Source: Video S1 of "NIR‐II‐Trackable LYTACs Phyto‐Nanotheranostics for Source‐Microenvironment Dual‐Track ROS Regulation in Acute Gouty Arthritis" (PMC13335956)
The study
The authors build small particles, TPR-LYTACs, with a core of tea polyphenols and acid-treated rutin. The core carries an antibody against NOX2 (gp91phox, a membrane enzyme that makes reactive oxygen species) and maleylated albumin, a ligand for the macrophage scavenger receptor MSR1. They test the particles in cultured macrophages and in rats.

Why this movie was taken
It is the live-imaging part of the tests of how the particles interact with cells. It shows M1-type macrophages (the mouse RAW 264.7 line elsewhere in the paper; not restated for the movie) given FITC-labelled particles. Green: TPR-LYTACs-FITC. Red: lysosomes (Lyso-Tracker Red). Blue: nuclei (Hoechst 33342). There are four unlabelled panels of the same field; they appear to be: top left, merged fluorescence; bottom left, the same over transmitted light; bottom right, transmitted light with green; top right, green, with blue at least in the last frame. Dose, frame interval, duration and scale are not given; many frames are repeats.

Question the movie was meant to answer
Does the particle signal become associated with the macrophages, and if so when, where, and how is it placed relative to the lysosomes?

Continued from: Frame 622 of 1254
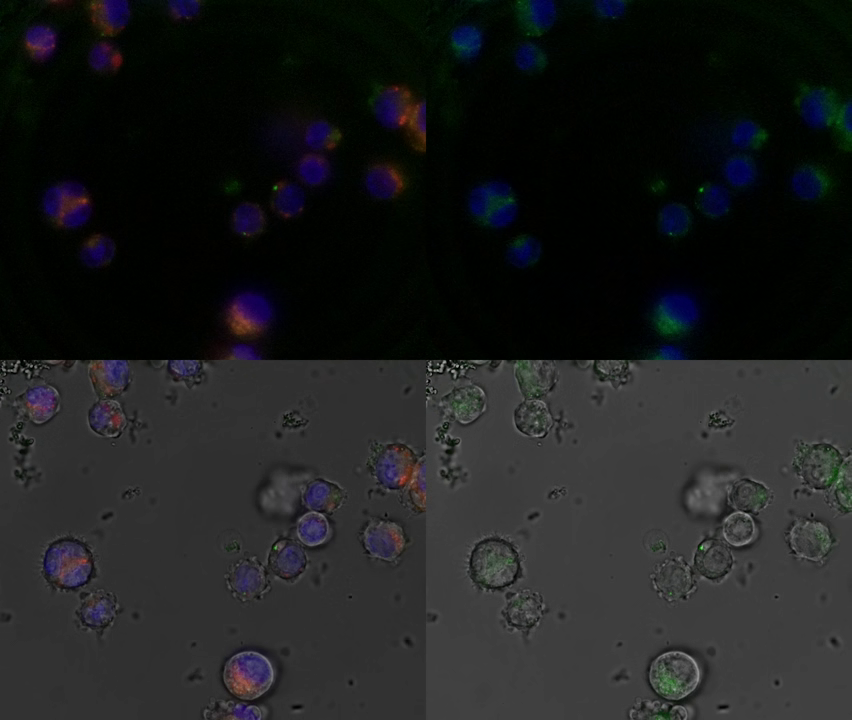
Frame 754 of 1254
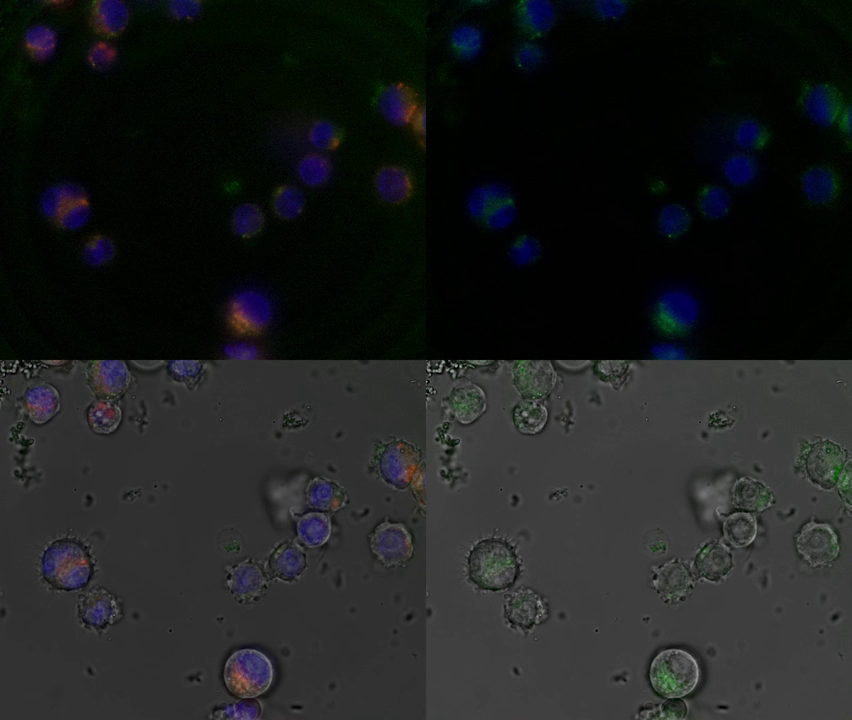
The angular chained macrophage's particle deposit now spreads over its acidic compartment. The FITC punctum stays sharp at the rim of the Lyso-Tracker-filled oval until about frame 736, then between about frames 742 and 754 it loses its compact form and covers several times the area, while the overlap between FITC and Lyso-Tracker there becomes strong. The oval is still visible in transmitted light, with FITC now lying over it, and short projections return along the margin. Cargo entering and dispersing inside an acidic vacuole, after being held against it for hundreds of frames, would produce this, and it is the clearest candidate for lysosomal delivery at a single site. A change in depth could also blur a punctum over the oval, although the lowest cell's tiny edge punctum stays compact. No fusion is resolved.

The upper chained cell's deposit remains a broad patch partly beside Lyso-Tracker. In the upper pair, the vacuolated cell contracts and shows clear vacuoles again as its Lyso-Tracker spreads into several clumps, so its earlier recovery was temporary. The round and three-nucleus cells retain juxtanuclear cargo without clear new uptake.

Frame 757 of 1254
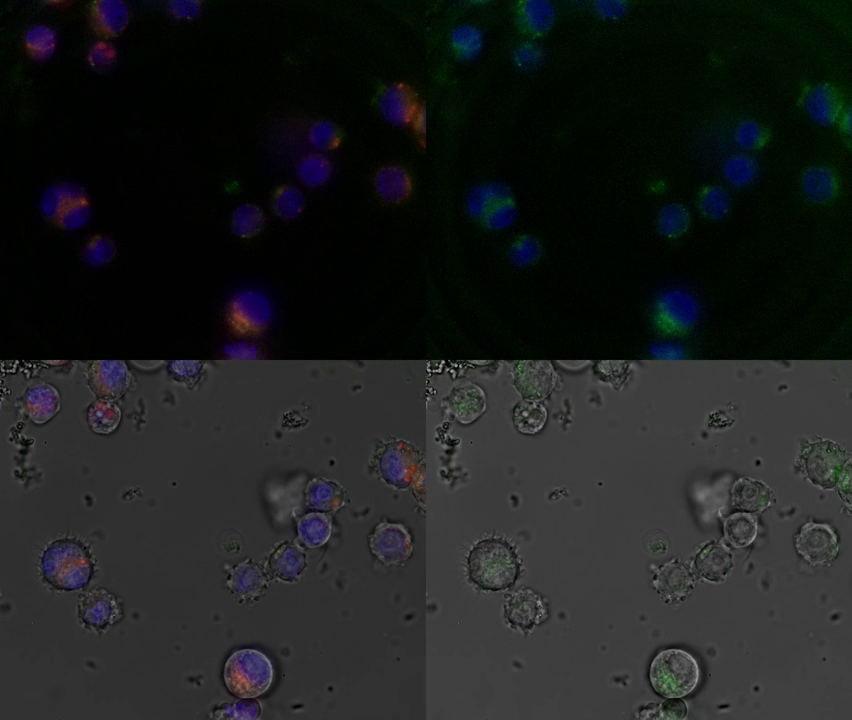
The macrophages show no clear uptake, release or further lysosomal delivery over these few frames; nuclei, outlines and vacuoles stay in place. FITC strengthens around almost every nucleus in the FITC panel as the cell-free background and remnant rise, while the merged view loses FITC background and shifts toward Lyso-Tracker. As before, the FITC panel is repeating a brightening that the merged view has just passed through, so these opposite changes are not cargo movement.

The brighter FITC view does test one reading. The angular chained cell's deposit is still a diffuse patch over its oval rather than a hidden bright punctum, so its lost compactness was not simply dimming. In the merged view the patch still coincides with Lyso-Tracker after the background has darkened again, so the overlap does not depend on a bright display. Dispersal in the acidic compartment or a focus shift both remain possible.

The lowest chained cell keeps its tiny edge punctum, and the round and three-nucleus cells keep their juxtanuclear cargo, consistent with stable retention.

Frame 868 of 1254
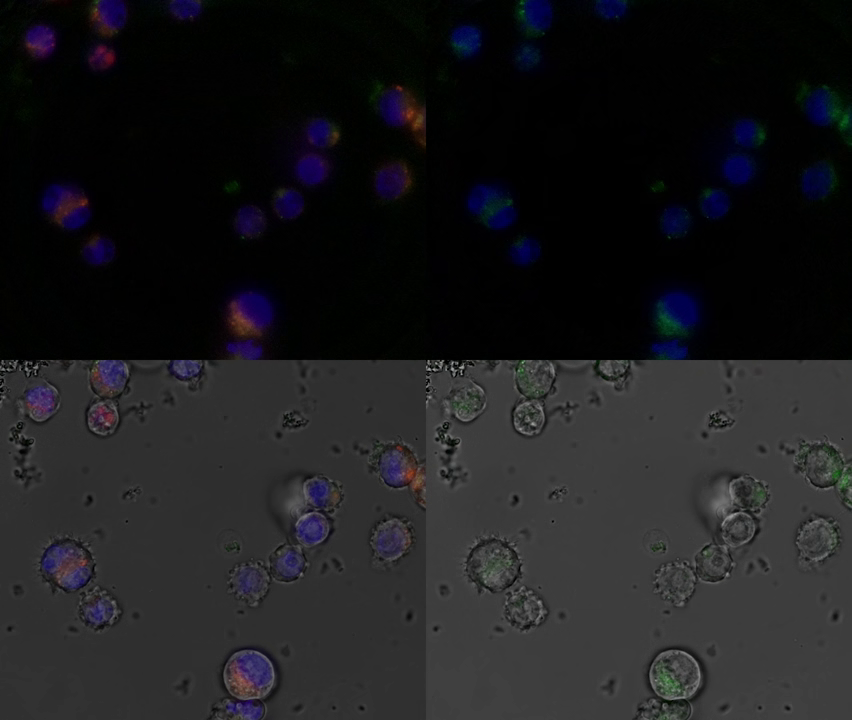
The macrophages keep their particle cargo while several remodel their surfaces, with no clear new uptake. The isolated cell below the upper ruffled cell loses its smooth, bright-rimmed outline and regains short projections, probably through actin remodelling. Its FITC and Lyso-Tracker both lie mainly toward its outer side, so particles may share a polarized endolysosomal region, though vesicle-level overlap is unresolved. The angular chained cell becomes rounder and smoother while its FITC patch stays spread beside the nucleus over the former oval, still overlapping Lyso-Tracker. Its compact punctum does not return, unlike after earlier blurring, which supports lasting dispersal in an acidic compartment over a brief focus shift, without proving fusion.

FITC falls around most nuclei along with the cell-free background, so this is not evidence of degradation or export. Lyso-Tracker also weakens modestly in most cells while Hoechst holds; dye bleaching is likely, but weaker acidification cannot be excluded. Juxtanuclear cargo survives in the round and three-nucleus cells, although one of the latter's three nuclei is fading from view. The cell touching the round one now resolves into separate Hoechst lobes; multinucleation, overlapping cells or nuclear fragmentation could fit, and refocusing may simply have exposed them.

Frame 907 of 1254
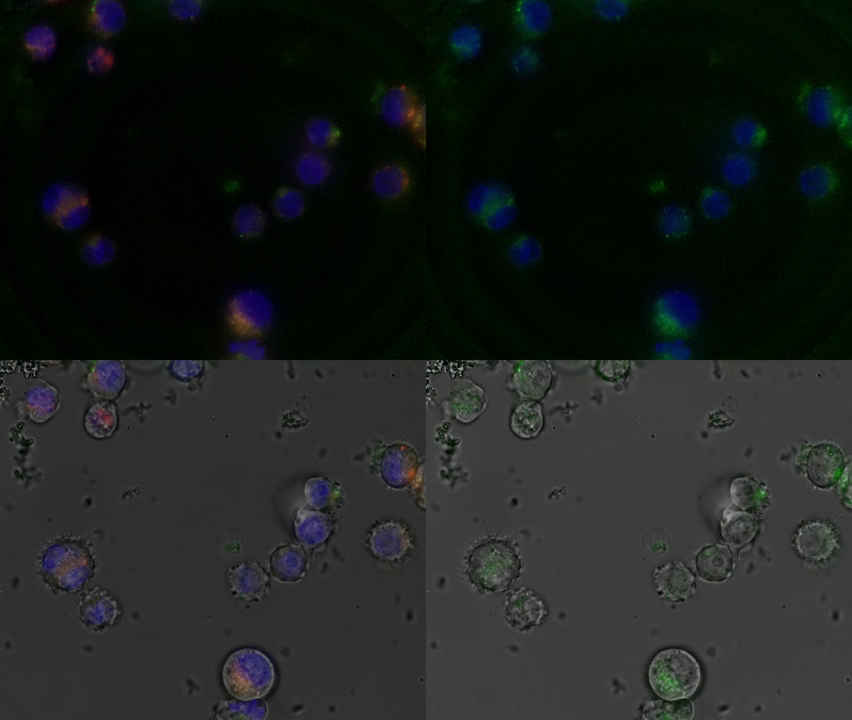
The upper chained macrophage is gathering its particle deposit again beside the nucleus. Its diffuse FITC patch becomes more concentrated from about midway and stands out most at the end. The final rise in background exaggerates this, but neighbouring deposits do not sharpen as much. A deposit returning to focus or vesicles reclustering would fit better than bulk uptake. This revises my view that the patch was staying dispersed, and weakens acid quenching as the cause of its earlier softening. It now partly overlaps Lyso-Tracker, although lysosomal entry remains unproven.

The second chained cell loses its smooth round outline and becomes angular where it meets its neighbours, another probable reversal of actin-driven rounding, and gains no obvious FITC. In the vacuolated cell, Lyso-Tracker regathers mainly along one side as the outline narrows. The cell touching the round one becomes smoother, while its Hoechst lobes appear less separate, so focus probably contributed to the earlier separation. The round and three-nucleus cells retain their juxtanuclear cargo.

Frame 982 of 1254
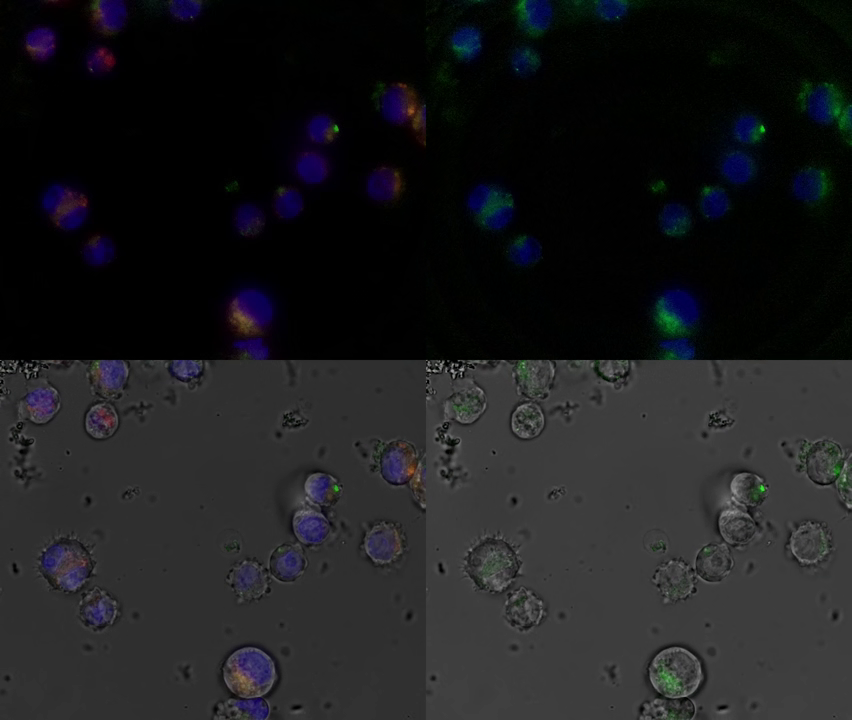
The upper chained macrophage's particle deposit resolves into two parts: a compact, very bright FITC punctum at the cell's outer edge, and the fainter patch between it and the nucleus. The punctum appears early in the interval, is bright by about midway and then persists. The FITC background darkens meanwhile, so display scaling cannot explain it. The patch shows mixed FITC and Lyso-Tracker signal, but the punctum is mostly FITC alone, so it is probably on the surface or in a compartment that is not strongly acidic. This qualifies my last note: the partial Lyso-Tracker overlap applies to the patch, not to this bright cargo. Refocusing, vesicle clustering or a newly bound aggregate all fit.

Other cells show cargo nearer lysosomes. In the upper ruffled cell, a FITC focus stands out at a Lyso-Tracker-bright spot facing its neighbour, separate from the ragged FITC-bearing material on its far side. The lowest chained cell's FITC becomes granular over one side and mixes with Lyso-Tracker, consistent with scattered endosomes or lysosomes coming into view. The isolated cell's FITC becomes a clearer outer crescent on the Lyso-Tracker-rich side, supporting a polarized endolysosomal region. The round and three-nucleus cells retain juxtanuclear cargo without clear new uptake, and only two nuclei are now distinct in the latter.

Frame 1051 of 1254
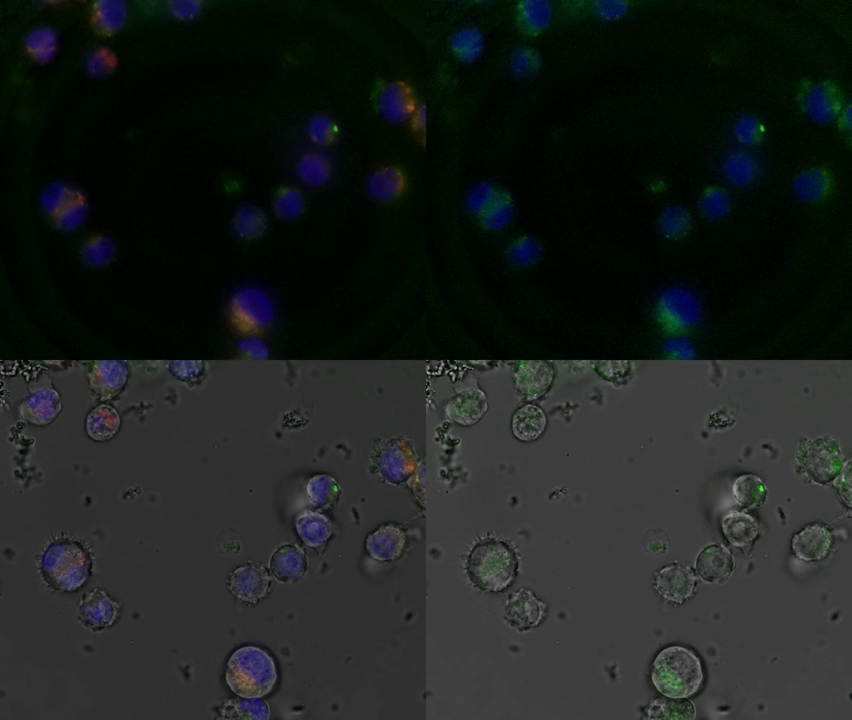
The isolated macrophage below the upper ruffled cell is remodelling its surface again, while its particle cargo stays put. It keeps short projections at first; by about midway a pale, blurred bulge has appeared on its lower side and persists, and soon after a smaller pale knob forms near its cargo-bearing side. The margin then looks smoother. Blebs or membrane sheets lifted out of focus would fit, and neither by itself means death. FITC and Lyso-Tracker remain together along the cell's outer side, with no obvious FITC in the bulges, so its endolysosomal region has kept its polarity.

The second chained cell puts out a short pointed protrusion away from the upper cell, also without visible particle gain. The upper cell's edge punctum persists, still mostly without Lyso-Tracker, which favours a lasting bound or weakly acidic deposit over prompt lysosomal delivery. The round and three-nucleus cells retain juxtanuclear cargo. FITC climbs gradually in every cell, but the cell-free remnant and background climb with it, so it is not a wave of delivery.

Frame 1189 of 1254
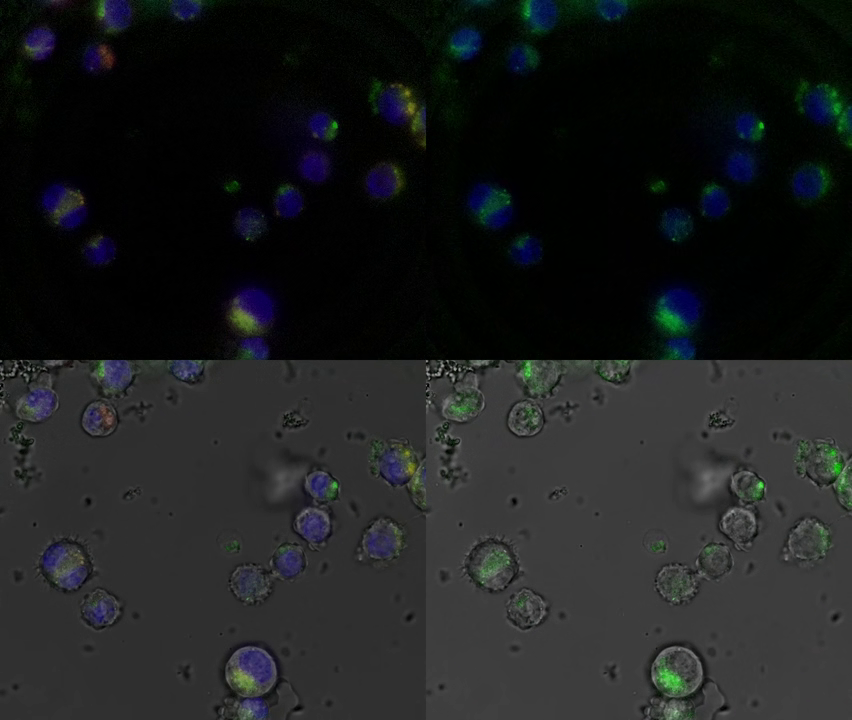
The isolated macrophage below the upper ruffled cell extends and then largely withdraws a membrane bleb. Its blurred bulge shifts along the margin and sharpens by about midway into a clear, FITC-poor lobe joined to the cell by a narrow neck, then shrinks to a small cluster of knobs; the smaller knob near its cargo-bearing side also disappears. This settles my bleb-or-lifted-sheet question in favour of a bleb: cytosolic pressure probably pushed membrane off the cortex, and in other cells a rebuilt actin cortex then pulls such membrane back (PMC4632591). Shedding of part of the lobe is also possible. The shrinkage argues against terminal apoptotic blebbing, and the cell keeps its outer FITC crescent throughout. At the end, the cell touching the round one shows a thin, pale outline, perhaps a similar bleb.

FITC steps up early in all cells and in the cell-free remnant together, so that is a display or acquisition change. It stands out more in the round cell near the end as the background darkens, but modestly and with fluctuations, so contrast settings or focus are likelier than steady uptake; the merge's shift toward FITC does not show loss of lysosomal acidity. In the upper ruffled cell, the spots facing its neighbour hold FITC and Lyso-Tracker together. The upper chained cell's edge punctum broadens late, perhaps through defocus or spreading, while its blurred neighbour becomes more diffuse, consistent with loose attachment.

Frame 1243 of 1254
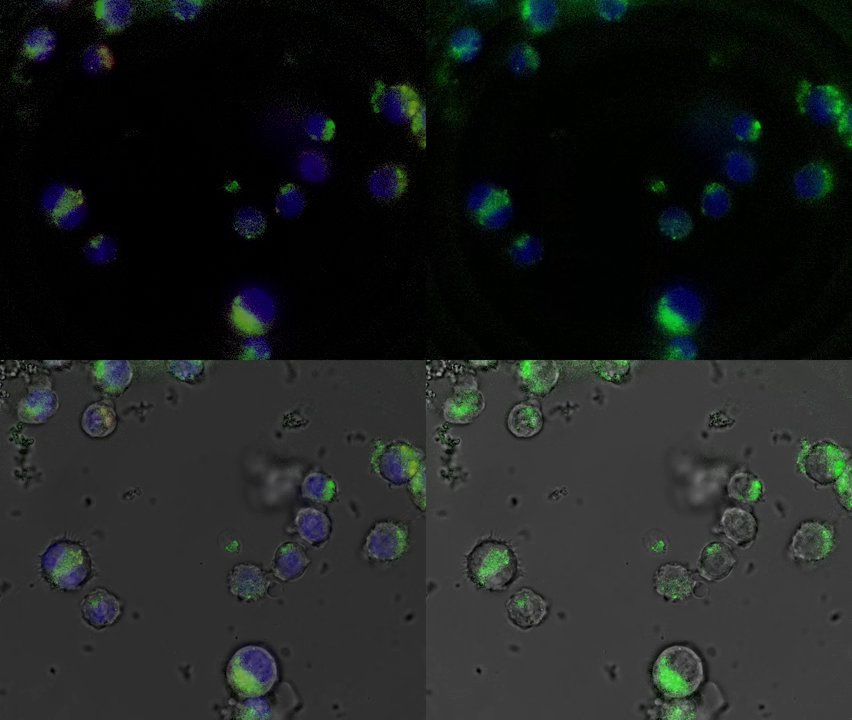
The lowest chained macrophage pushes out a small bleb near its contact with the angular cell. It begins as a compact, dark knob, stretches about midway into a thin dark process, then its tip rounds up, the process shortens and the tip ends as a pale, FITC-poor sphere against the cell margin. The sphere goes on swelling from roughly 11 to 15 pixels across, about a third. Cytosolic pressure lifting membrane off a weakened patch of cortex would fit, though a membrane tube or tethered vesicle drawn back to the surface is possible; whether it will retract is unknown. Nearby, the second chained cell withdraws its short protrusion and the isolated cell smooths its margin, both probably through actin remodelling. The pale lobe beside the cell touching the round one persists in altered shape.

FITC jumps abruptly at the end in nearly every cell, and in the cell-free remnant too, which cannot be actively engulfing particles. A display or acquisition change is therefore likelier than synchronized uptake, and the merge's shift toward FITC does not show lost lysosomal acidity. The upper cell's punctum had narrowed only slightly before this jump, so its earlier broadening may be focus or spreading; its present breadth is partly brightness. Cargo positions otherwise hold.

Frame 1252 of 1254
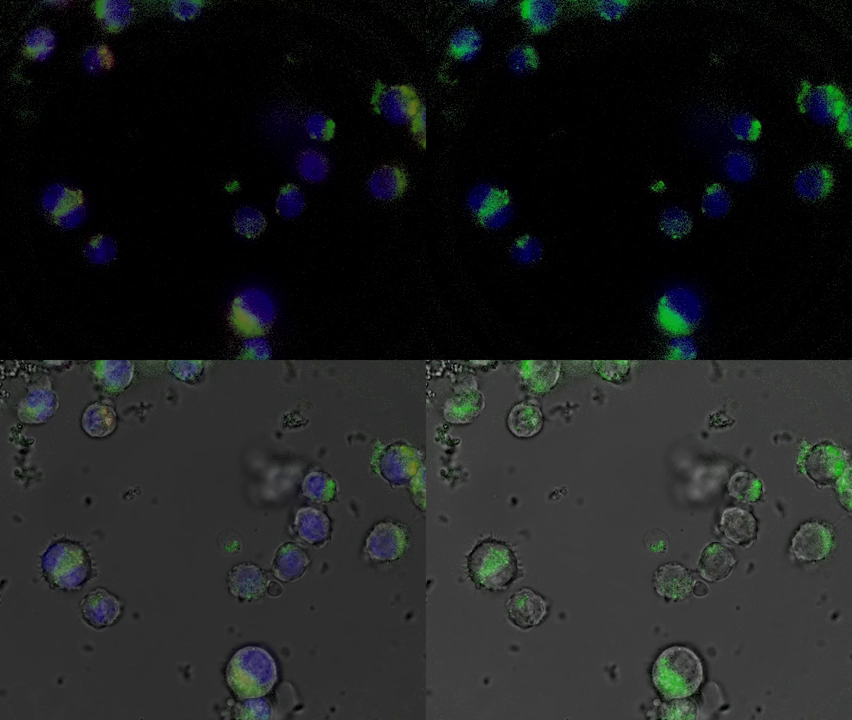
The lowest chained macrophage keeps its bleb: the sphere stays about the same size against the cell near its contact with the angular cell, and only its rim and interior look darker, which a focus change would explain. Retraction has not begun to show. The three-nucleus cell's fine projections and the isolated cell's outline also hold, as expected over so few frames.

Particle cargo does not visibly move. FITC drops in most cells and in the remnant and then returns, while the merge shifts back toward Lyso-Tracker, which supports my view that the last jump was not uptake.

As the movie nears its end, most macrophages carry particles. In the round and three-nucleus cells these lie in the juxtanuclear lysosomal region, and in the isolated cell along the same side as its Lyso-Tracker, consistent with delivery. The angular cell's FITC stays spread beside its nucleus, where its acidic oval was. The upper ruffled cell shows both patterns, FITC with Lyso-Tracker toward its neighbour and FITC alone on ragged material along its far margin; the upper chained cell's bright edge deposit also remains largely separate. Lyso-Tracker has weakened in all cells, so a merge that looks increasingly FITC-rich does not mean more particles. Association is well supported and lysosomal arrival is plausible; MSR1 dependence and NOX2 degradation are untested here.

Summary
Macrophages bind material at their surface, enclose it in vesicles and pass it to acidic lysosomes. TPR-LYTACs are designed to use this route through MSR1, taking NOX2 with them. At frames 1–7 the cells keep acidic, Lyso-Tracker-positive compartments and show no detectable FITC. FITC flickers in the large round cell's juxtanuclear Lyso-Tracker cluster at frame 34 and is steady there from about frames 55–67; a cell touching the upper ruffled one loads equally early. By frame 184 the three-nucleus cell and others follow, so acquisition is uneven. From about frame 325 the cells mainly retain cargo while their surfaces round, spike and bleb. In the angular chained cell, a punctum sits for hundreds of frames at the rim of a Lyso-Tracker-filled oval that was there before any particles; between about frames 742 and 754 FITC spreads over that oval and overlaps Lyso-Tracker. The upper chained cell's deposit blurs and sharpens repeatedly, partly through focus. Lyso-Tracker weakens by about 20–40% in most cells between frames 400 and 1220 while Hoechst does not; bleaching is likely, as this dye bleaches readily (PMC7254985), but lower acidity is not excluded. The strong FITC at frames 1243–1252 also appears in a cell-free remnant, so it is not a late burst of uptake. Real times are unknown.

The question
The movie answers partly. Association is clear: FITC is undetected at frame 7, present in some cells by frame 106, widespread by frame 184 and retained to frame 1252. Placement is mixed. In the round, three-nucleus and isolated cells, FITC lies in the Lyso-Tracker-rich region (frames 184, 622, 982), which fits lysosomal delivery; the angular cell's change near frame 750 is the clearest candidate event. The upper chained cell's punctum (373, 982) stays largely separate, as does FITC on ragged material at the upper ruffled cell's margin, although that cell's other side does show overlap (1078, 1189). The FITC panel runs about six frames behind the others and the display clips weak signal, so onset may be earlier than seen, and colour balance is a poor measure of delivery. Without optical sections, stable scaling or a frame interval, overlap within single vesicles and delivery rate cannot be established. FITC quenching in acid could hide some arrival. MSR1 dependence and NOX2 degradation are untested.

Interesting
1. Cells acquire particles unequally. The second chained cell has little FITC at frame 1252 although its chain neighbours are loaded. Receptor level, activation state or local particle contact could explain this. I am fairly confident of the difference, not of its cause. Test: stain MSR1 and an M1 marker after imaging, and compare with per-cell FITC, with and without MSR1 blockade.

2. The angular cell holds a punctum against a pre-existing acidic oval, then FITC spreads over it within about a dozen frames and never re-forms the compact punctum. Cargo may have entered and dispersed in the vacuole, or a change in depth may have blurred it. I am confident of the spread and overlap, and less so of entry. Test: image LAMP1, membrane dye and a pH-insensitive particle label in three dimensions.

3. Cells round up or bleb and recover; the isolated cell's bleb forms from about frame 1018 and shrinks to small knobs by 1189. This could be ordinary cortical remodelling, or stress from particles or illumination. I am confident it shrinks, not why. Test: image particle-free and low-light controls with an actin reporter and a death marker.

